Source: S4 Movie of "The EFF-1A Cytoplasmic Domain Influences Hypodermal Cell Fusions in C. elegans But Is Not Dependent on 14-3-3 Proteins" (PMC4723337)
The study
EFF-1 is needed for most cell fusions in C. elegans. The authors ask whether its cytoplasmic domain, and the 14-3-3 proteins PAR-5 and FTT-2, matter for its function and location in the hypodermis (epidermis), using mutants, RNAi and live imaging.

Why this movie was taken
It is the wild-type reference for a reporter not previously characterised for following cell fusion. One embryo carries elt-3p::yfp, which puts diffusible YFP (shown in grey) in the cytoplasm of a subset of hypodermal cells; YFP can pass between cells only if their cytoplasms become continuous. Single panel: maximum-intensity projection of 27 spinning-disk confocal sections, 1 µm apart, through the whole embryo. Labels: A, anterior; P, posterior; D, dorsal; V, ventral (D and V are not on every frame). Arrows were added by the authors; yellow ones mark sites also examined in other genotypes. The clock runs from 382.5 to 455.0 min, with a stack every 2.5 min; its zero is probably fertilization, but this is not stated for this movie. Scale bar 5 µm.

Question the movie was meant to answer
Does the distribution of YFP among hypodermal cells change during this period of development, and if so, when and where?

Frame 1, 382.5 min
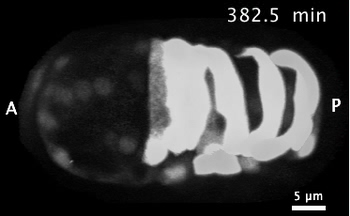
The embryo's outer skin, the hypodermis, is a single-layered epithelium being converted partly into syncytia. In wild type, dorsal hypodermal cells interdigitate across the midline into transverse strips reaching from one seam-cell row to the other, and their nuclei cross the midline too; 17 of them then fuse with each other and with several ventral cells to build hyp7, the large body syncytium (PMC5612239). EFF-1 drives these fusions, opening pores that widen until the cytoplasms are continuous. Seam cells stay separate and do not express ELT-3 (PMC7151205). Because elt-3p::yfp fills only some cells, a neighbour that fuses with a filled cell should gain YFP, while the donor may be diluted; slow brightening could instead reflect the neighbour's own expression.

Here, YFP expression is mosaic. Strongly filled strips span most of the body's visible width, so the embryo is probably seen from its dorsal or dorsolateral side, with the strip ends lying left and right. Dark strips between them are probably hypodermal cells with little expression, still closed to their neighbours. Along the front of the mid-body block, one strip has intermediate signal, as does a patch near the ventrolateral cells; either may be early transfer or weak expression. Head cells show only faint rounded signal, and several ventrolateral cells are filled. The brightest cells exceed the display's useful range, so borders within the block are hidden and some fusion may already have occurred.

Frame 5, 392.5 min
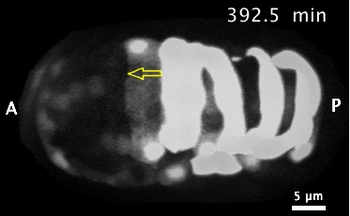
The first resolved fusion happens at the front of the mid-body block: the moderately filled strip opens into its dark anterior neighbour. YFP stays behind a sharp border through 387.5 min, then by 390 min spreads across about one more cell width, stopping abruptly at what is probably the recipient's far membrane. The donor strip dims at the same time. This rapid, reciprocal change fits YFP being shared and diluted between two joined cytoplasms, and is too fast for new expression and YFP maturation; EFF-1 is the likely fusogen, though it is not imaged.

By 392.5 min a bright rounded body has developed in the recipient on the far side of the body, probably its nucleus taking up YFP, while the donor's bright near-side end has resolved into a similar body, probably its own nucleus. Nuclei on opposite sides of the midline are what interdigitated dorsal cells should show, since each nucleus migrates across it (PMC13224763).

The strip is therefore better read as a donor with its own YFP than as early transfer from the block: their steep boundary persists, suggesting they are still separate. The posterior dark strips remain largely unfilled, so fusion is local.

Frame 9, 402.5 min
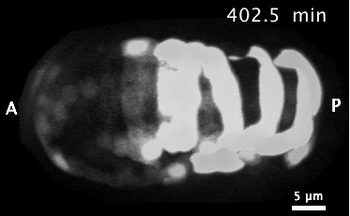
The newly joined pair has settled into a shared cytoplasm, and no further cell gains YFP abruptly over these 10 min. The fused compartment keeps its level and its anterior limit, apart from a slight forward drift shared with the front of the mid-body block. Pore opening and mixing were therefore fast. The next cell forward brightens only slightly and gradually behind an unchanged steep border, which fits weak expression of its own, or scattered light, better than an open pore. The recipient's nucleus, on the far side of the midline, stays much brighter than the thin cytoplasm around it, probably because it is thicker and YFP readily enters nuclei.

The donor's near-side nucleus now abuts the block with no visible gap, but the compartment does not jump in brightness, so this is probably contact or overlap in projection rather than fusion. The posterior dark strips also remain unfilled.

The block's front cell develops fine, branched YFP-poor clefts, first toward the far side and then toward the near side, which persist. They may be local thinning or infolding where it meets its neighbour, or excluded organelles; without a membrane marker they cannot be called fusion.

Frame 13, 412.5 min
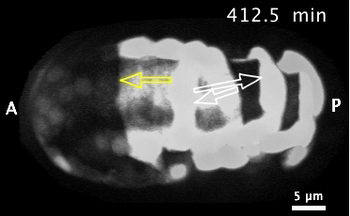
Hypodermal fusion now adds cells on both sides of the mid-body block. The block's front cell first opens into the earlier fused pair: their border holds through 407.5 min, then by 410 min the pair brightens strongly, including the nuclear regions on both sides of the body. The front cell's cytoplasm between those regions becomes patchy and dimmer, so YFP is being shared and diluted. A steep edge exposed behind it probably marks another cell of the block, still closed and previously hidden by saturation.

Between 410 and 412.5 min, the dim cell wedged within the block gains YFP across most of its width. The strip behind it becomes patchy along its posterior edge, suggesting it is the donor. The remaining dim patch may be thin cytoplasm or incomplete mixing.

Two dim bands now run lengthwise through the front compartment, flanking a brighter ridge that is probably the dorsal midline. They lie where the earlier clefts were, so the cells are probably thinned over the paired dorsal muscles. The pair's anterior border and the posterior dark strips remain closed to YFP, so fusion advances stepwise, one boundary at a time.

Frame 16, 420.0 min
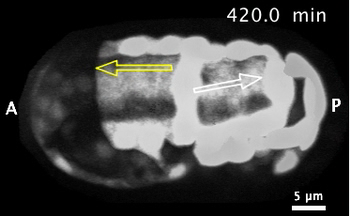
The hypodermal syncytium now grows outward in both directions, recruiting a YFP-poor cell at each end of the mid-body group. Posteriorly, the dark cell behind the block stays closed through 415 min. By 417.5 min it holds intermediate YFP, including in a far-side body that is probably its nucleus, yet a steep step still separates it from the patchy, dimming cell in front. By 420 min that step is gone and the nuclear region is bright. A few narrow pores may have limited exchange before widening, with the cell in front the likely donor, although some contribution from the saturated strip behind cannot be excluded.

Anteriorly, the long-standing limit gives way between 417.5 and 420 min. The cell ahead already had faint YFP by 412.5 min, probably its own weak expression or scatter, then brightens abruptly across one cell width. Its far-side end remains only moderately filled, either because the opening is recent or because its nucleus lies on the other side.

Both recipients share the dim band seen in their neighbours, which favours thin cytoplasm, probably over dorsal muscle, over incomplete mixing. The saturated central strip still appears closed on both sides, and the hindmost dark strip remains unfilled.

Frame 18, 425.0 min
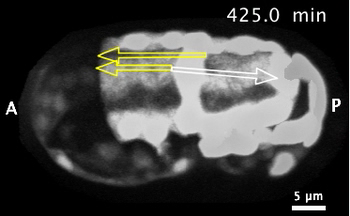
The syncytium pauses outward recruitment and shares out the YFP it already holds. No further cell clearly fills. The membrane ahead of the newest anterior recipient and the hindmost dark strip both still hold YFP back, so each new fusion seems to wait for its own boundary to open.

In the anterior compartment, rounded bodies, probably nuclei, stand apart in rows on the far and near sides, with dim bands between each row and the brighter midline ridge. The newest recipient's far-side end stays moderate, so it is probably cytoplasm, its nucleus being on the near side.

The central strip remains saturated with steep edges, so it still looks closed, although saturation would hide modest dilution or narrow openings. The authors' new arrows run from it into both compartments at 422.5 min; earlier arrows appeared about 5 min before their boundaries opened, so these probably mark a coming fusion rather than existing continuity.

The near-side dim band moves more than 1 µm toward the dorsal edge, the far one narrows, and faint ventral cells come into view, as expected if the embryo rolls from its back toward its side. This accounts for the apparent narrowing of the hindmost dark strip.

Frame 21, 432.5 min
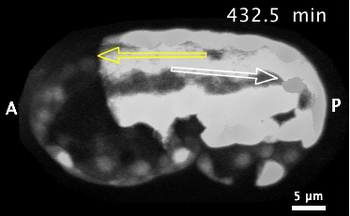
The hypodermis joins its two separate fusion fronts into one syncytium as the central strip, until now a closed YFP reservoir, opens to both sides. At 427.5 min the strip still has steep edges across the dim band, although the midline ridge is already brighter in the compartments ahead and behind, so small pores may have opened first on both sides. By 430 min YFP is much stronger in the anterior compartment, and the strip's own cytoplasm within the dim band has dimmed and narrowed, making the two dim segments nearly continuous. This reciprocal change fits donor dilution. The shared dim band is probably thin cytoplasm over dorsal muscle, because its partner lay across the midline from it; epidermis and muscle are being tied together by attachment structures at about this age in other work (PMC7151205).

At 432.5 min the hindmost dark strip is largely filled, leaving a soft-edged patch and a small gap on its near side. It has probably fused too, though saturation and embryo rolling prevent identifying the donor: the dim band has moved more than 2 µm dorsally since 425 min. The syncytium's anterior boundary still holds YFP back. The deepening ventral notch suggests body bending continues during fusion.

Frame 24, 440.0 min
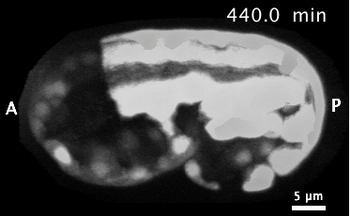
The hypodermal syncytium now extends ventrally near the tail, after a pause in which its YFP evens out. Through 437.5 min, the ventral cell at the rear holds only a faint rounded body, probably its nucleus. By 440 min that territory is strongly filled and meets the bright posterior hypodermis, an abrupt gain that fits a newly opened fusion pore better than the cell's own expression. A narrow dim strip between it and the lateral hypodermis may be thin cytoplasm or a border still closed. The donor is hidden by saturation.

The mottling near the dorsal edge fades and the dim dorsolateral band becomes more uniform, as expected if YFP is still mixing through joined cytoplasm, perhaps with some continued synthesis; the far side also keeps rolling out of view. The anterior border stays closed.

The syncytium's ventral projection brightens and reaches the bright ventral body, yet the dim cytoplasm around that body does not fill, so contact or overlap is likelier than fusion. The ventral notch sharpens as the body continues to bend.

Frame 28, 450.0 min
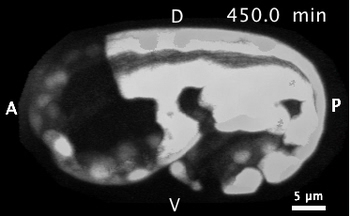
The hypodermal syncytium now adds a ventral cell beside the body bend, the one surrounding the bright ventral body. Its cytoplasm stays dim through 442.5 min and is slightly brighter at 445 min, perhaps through a first small pore. By 447.5 min it is strongly filled down to the ventral edge and broadly continuous with the syncytium's ventral projection. This jump within one interval fits pore widening and YFP inflow rather than expression. It also supports the earlier reading that contact came before fusion, and suggests the ventral body was this cell's own nucleus.

At 447.5 min a YFP-poor rounded space with a thin rim appears on the junction's anterior side; by 450 min only a speck remains nearby. It may be a vacuole or a gap enclosed by folded cytoplasm.

The anterior border and the dark territory behind the projection remain unfilled, as does the small posterior gap, so fusion remains selective. Some of the dark cells below the lateral edge are probably seam cells, which express neither ELT-3 nor EFF-1 at this age (PMC7151205). The rear ventral cells shift forward beneath the body, consistent with continuing elongation, while the dim dorsolateral band, about 8 µm nearer the dorsal edge than at 415 min, shows that the embryo has rolled onto its side.

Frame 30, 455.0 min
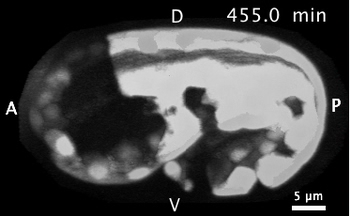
The hypodermal syncytium recruits no further clearly resolved cell at the end of the movie. The anterior boundary, the dark territory behind the ventral projection and most of the dim rear ventral cytoplasm hold YFP back, although each lies close to bright cytoplasm. Those cells are therefore probably still separate, as expected if fusion depends on the particular pair of membranes rather than on contact alone. One possible exception appears only at 455 min: a small patch between the syncytium's rear ventral edge and a neighbouring nucleus rises to intermediate YFP. It could be a first opening, or overlap as the tail moves; one stack cannot decide.

The posterior gap loses its ventral extension and becomes a rounder, enclosed space, so the surrounding cytoplasm has closed in there, by local spreading or late YFP mixing.

Irregular YFP-poor spaces grow at the anterior side of the recently fused ventral junction. A similar space came and went there earlier, suggesting dynamic folds, thinning or vacuoles where the joined cells remodel, rather than loss of continuity.

The rear ventral cells slide forward by roughly 1 µm or more, carrying the tail beneath the body. Elongation, which in other work is driven at this stage mainly by actomyosin contraction in the seam cells (PMC7151205), thus continues alongside syncytium formation.

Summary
The embryo's hypodermis turns many separate epithelial cells into a shared cytoplasm, one boundary at a time. It is seen first from the dorsal or dorsolateral side and rolls onto its side by about 450 min. At 382.5 min YFP fills some transverse cells while their neighbours stay dark behind sharp borders. The first resolved fusion, by 390 min, opens a moderately filled strip into its anterior neighbour. By 410-412.5 min the mid-body block joins this pair in front, and a dim cell within the block fills. Recruitment extends to one cell at each end by 420 min. The central strip, a saturated reservoir, opens to both sides by 430 min, joining the two fronts. The hindmost dark strip is largely filled by 432.5 min, a rear ventral territory by 440 min and a mid-ventral cell by 447.5 min. Donors visibly dim in several of these events, as expected when YFP is shared. This fits assembly of hyp7, which in other work occurs between comma (about 395 min) and twofold (about 450 min) stages (PMC5612239), with EFF-1 the likely but unseen fusogen. The body bends and elongates throughout, and some borders stay closed at 455 min.

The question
Yes: YFP changes from separated strips to an almost continuous dorsal and lateral territory, plus some ventral cells. The movie answers whether, when and roughly where clearly. The informative transitions are 387.5-390, 407.5-412.5, 415-420, 427.5-430, 430-432.5, 437.5-440 and 445-447.5 min. Abrupt recipient gain, with donor dimming in the clearest cases, favours cytoplasmic continuity over new expression; the cell ahead of the front shows the contrast, brightening slightly and gradually before its abrupt gain at 417.5-420 min. The authors' arrows tend to appear about 5 min before the openings they mark, so an arrow alone is not evidence of continuity. The answer is partial for exact partners and for fusions before 382.5 min, because saturation, projection and rolling hide borders and there is no membrane marker. One wild-type embryo cannot show variability or EFF-1 dependence.

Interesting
First, the anterior border holds YFP back from about 420 to 455 min while the body behind it fuses. It may be a programmed limit between hyp7 and head hypodermis. I am confident it stays closed, but less so of its identity. Lineage tracing with a junction marker, then forced EFF-1 expression in the cells ahead, would test it.

Second, fusion here does not sweep as a simple wave, although dorsal fusions have been described as an anterior-to-posterior wave (PMC7151205): outer cells join before the central strip opens. Each membrane pair may be licensed separately, perhaps by when EFF-1 reaches it. The late opening is fairly secure, the cause a guess. Lower-exposure imaging of tagged EFF-1 with a membrane marker would test this.

Third, two dim bands flank a brighter dorsal midline across successive fused cells; the far one rolls out of view and the near one persists to the end. Paired bands inside the fused dorsal cells probably mark hypodermis thinned over the left and right dorsal muscles. Seam cells are unlikely, because they lie outside these strips and lack ELT-3 (PMC7151205). Confidence is moderate to good; a muscle marker, viewed as optical sections, would settle it.

